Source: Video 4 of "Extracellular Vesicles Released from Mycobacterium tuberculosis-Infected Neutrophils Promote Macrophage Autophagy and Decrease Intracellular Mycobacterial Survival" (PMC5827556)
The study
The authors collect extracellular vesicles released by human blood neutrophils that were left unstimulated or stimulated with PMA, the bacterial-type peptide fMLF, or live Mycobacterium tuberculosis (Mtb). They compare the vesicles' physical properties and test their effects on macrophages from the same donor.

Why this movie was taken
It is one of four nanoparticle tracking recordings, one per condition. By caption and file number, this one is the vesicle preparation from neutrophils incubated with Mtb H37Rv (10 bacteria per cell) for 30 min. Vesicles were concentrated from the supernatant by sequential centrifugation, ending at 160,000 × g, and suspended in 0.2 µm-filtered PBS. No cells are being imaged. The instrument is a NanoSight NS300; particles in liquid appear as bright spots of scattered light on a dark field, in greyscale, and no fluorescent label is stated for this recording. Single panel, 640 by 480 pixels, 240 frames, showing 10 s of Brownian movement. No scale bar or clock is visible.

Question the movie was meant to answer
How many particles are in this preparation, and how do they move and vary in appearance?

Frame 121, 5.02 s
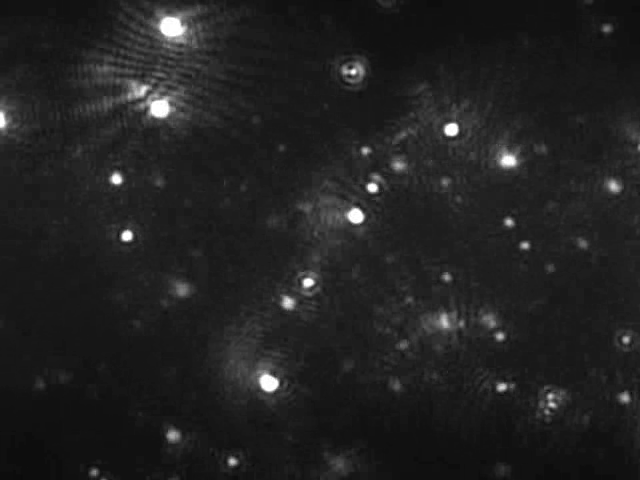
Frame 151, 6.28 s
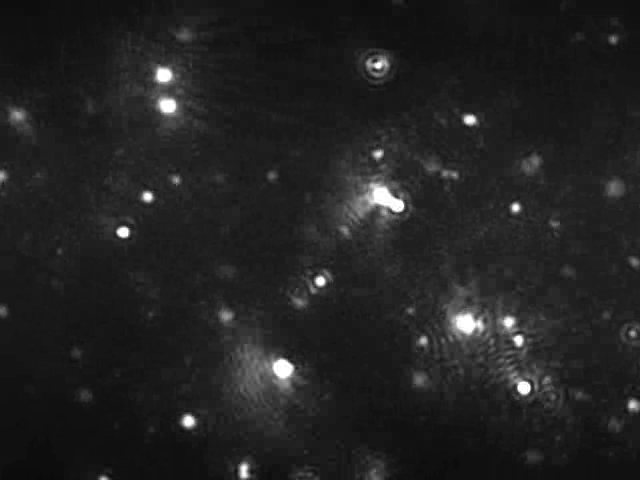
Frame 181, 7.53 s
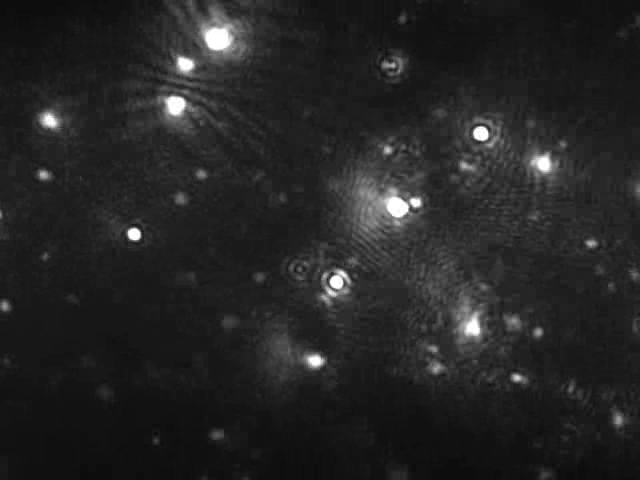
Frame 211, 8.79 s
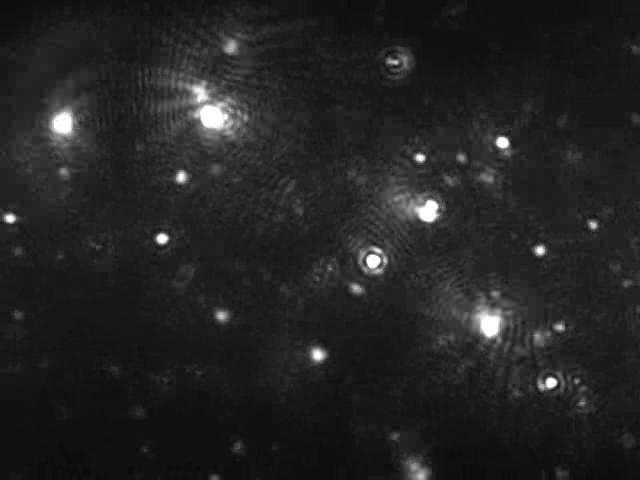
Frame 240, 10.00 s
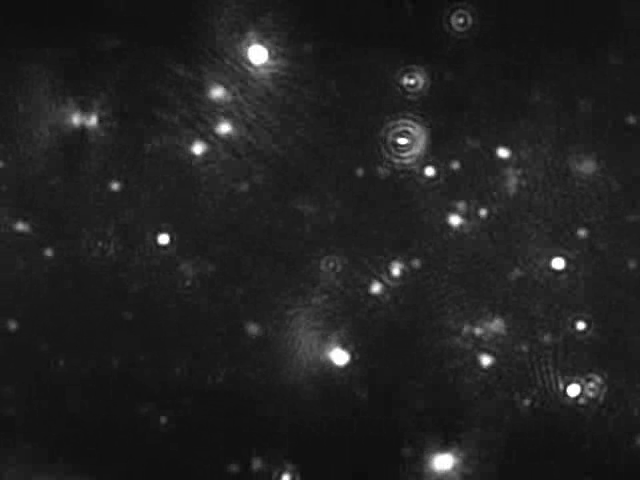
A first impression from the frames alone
A giant flaring scatterer reappears as two side-by-side spots on one axis: possible end glints of a rod, perhaps a bacillus. The notes record its flares and final fading but not its dim form. At 6.82 s and again at 10.00 s it shows two similar spots side by side, with about the same gap (near 2% of the field's width) and the same nearly horizontal axis; 7.41 s looks like a faint version. Between these it is one spot or a large glare. It wanders little vertically after 6.8 s, which suggests slow diffusion. A randomly tumbling pair of spheres should show many axes. A rod can glare when it meets the specular condition and show only its two ends at particular orientations. NTA fields are often quoted as roughly 100 µm wide; if that holds here, the gap is about 2 µm, in the range of Mtb bacilli. There is no scale bar, so this is a hypothesis, but it would explain why large saturated patches dominate the Mtb recording and are rare or absent in the other three. Leftover bacteria or bacterial fragments would matter for the macrophage assays.

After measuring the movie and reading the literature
Twin spots do not identify a bacillus
A large flashing particle in the tuberculosis vesicle sample does split repeatedly into two side-by-side spots, but one particle in a bacteria-free vesicle sample does the same, and the spacing is close to what blurred interference would give, so the twin spots are not evidence of a bacillus.

What cannot be tested here comes first: the movies contain no bacteria-only sample, stain, fluorescence or scale, so the composition of the flashing particle remains unknown.

The first reader's observation is real. One particle enters at the left edge and flashes. In 15 of 78 tracked frames it is two spots, 16.4 +/- 2.0 pixels apart and mostly near horizontal, although frames 157 and 224 are tilted. The pair appears and vanishes within single 42 ms frames.

Does it mean a rod with a glint at each end? The most useful comparison is the fMLF vesicle movie, where no bacteria were added. One particle there is a clean twin in 5 frames checked by eye, with single ringed spots between. That is one particle in one of three other movies; Videos 1 and 2 are undetermined, because my search was too insensitive to prove absence. A second scatterer in the main movie twins at frames 31-34.

The shape of the lobes favours interference. In 10 of 11 fitted target frames, and all 4 usable fMLF fits, lobes are narrower along the pair's axis than across it, as when a dark seam cuts one blur. Gap divided by lobe width is 1.33 for the target, 1.22 for the fMLF particle and 1.51 for the second scatterer. A simple model of two out-of-phase points gives about 1.1-1.3 even when the points are too close to resolve. A steady gap is therefore not a ruler for length.

Some measurements go against this reading. The target's single spot is wider than its neighbours (11.7 versus 8.7 pixels). If that is true size rather than defocus, the gap approaches what simulated rods give. The second scatterer exceeds the model's ratio. The target's axis is steadier than the fMLF particle's automated value, although 4 of the 5 verified fMLF twins are also near horizontal. The spread in gap lies between simulated clumps and rods and decides nothing. Diffusion intervals overlap between the two movies, so slow motion is not shown.

The largest flares do occur only in the Mtb movie, and the methods passages describe no filtration of the supernatant or bacteria-only control. Figure 1 shows sizes up to 689 nm and clustered round vesicles, but its electron microscopy used an extra spin. Contamination is thus neither shown nor excluded.

I conclude, at about 70%, that the twins are interference from one irregular particle or clump; the vesicle-clump identity is inferred. The nearest paper opened already states that tracking cannot separate aggregates from large vesicles. What is left is a small caution about reading twin spots as rod ends.

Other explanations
(a) Rod/bacillus with end glints, about 12%. For: wide spot, fairly steady axis, rods give twins in simulation with mean gap 1.49 dark-ring radii; diffusion does not exclude it; no filtration or bacteria-only control in the passages read. Against: same form in a bacteria-free sample; lobes are 11.5-13.7 px wide across the axis, too wide for an in-focus thin rod; gap spread 2.0/16.4, about 0.15 of an inferred ring radius, lies between clumps (0.08-0.11) and rods (0.33) and does not decide. (b) Reflection and refraction glare points on one large sphere, about 10%. For: near-horizontal twins in the target and in the verified fMLF frames. Against: tilted frames 157 and 224, fast switching; beam direction undocumented. (c) Two free neighbours, about 4%. Against: gap stays 12-19 px for over 3 s while a lobe vanishes and returns. (d) Compression or duplicate frames, about 2%: no duplicates. Remaining 2%: other.

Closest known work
Nearest opened: PMC3760643 (passages), protocol for vesicle NTA. Same: large particles show diffraction rings, and NTA cannot tell aggregates from large vesicles. Different: no twin lobes. Also opened in passages: PMC11258784, simulated and measured coherent images of nonspherical particles (not vesicles in NTA); PMC6600421, strongly scattering aggregates in NTA, no lobes; PMC5827556, the source, heterogeneity and concentration only. PMC10339794, tumbling nanorods giving dark-field bursts, seen only as a search summary. What remains as new is only a small image-reading caution: twin spots in NTA should not be read as rod ends.

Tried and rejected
Diffusion to separate rod from clump: intervals too wide and centroid jumps with lobes. Global close-pair census: mostly neighbours and rings. Switching-twin census: too insensitive, missed a verified twin. Automated count on a bright PMA particle (86 of 120 frames): false positives, pictures show a ringed single spot plus neighbours. Video 3 automated counts (26 of 61 and 35 of 81 frames) include ring fragments, so only 5 frames checked by eye are claimed. Shared horizontal bias in all movies: not established. Micrometre scale: unavailable.

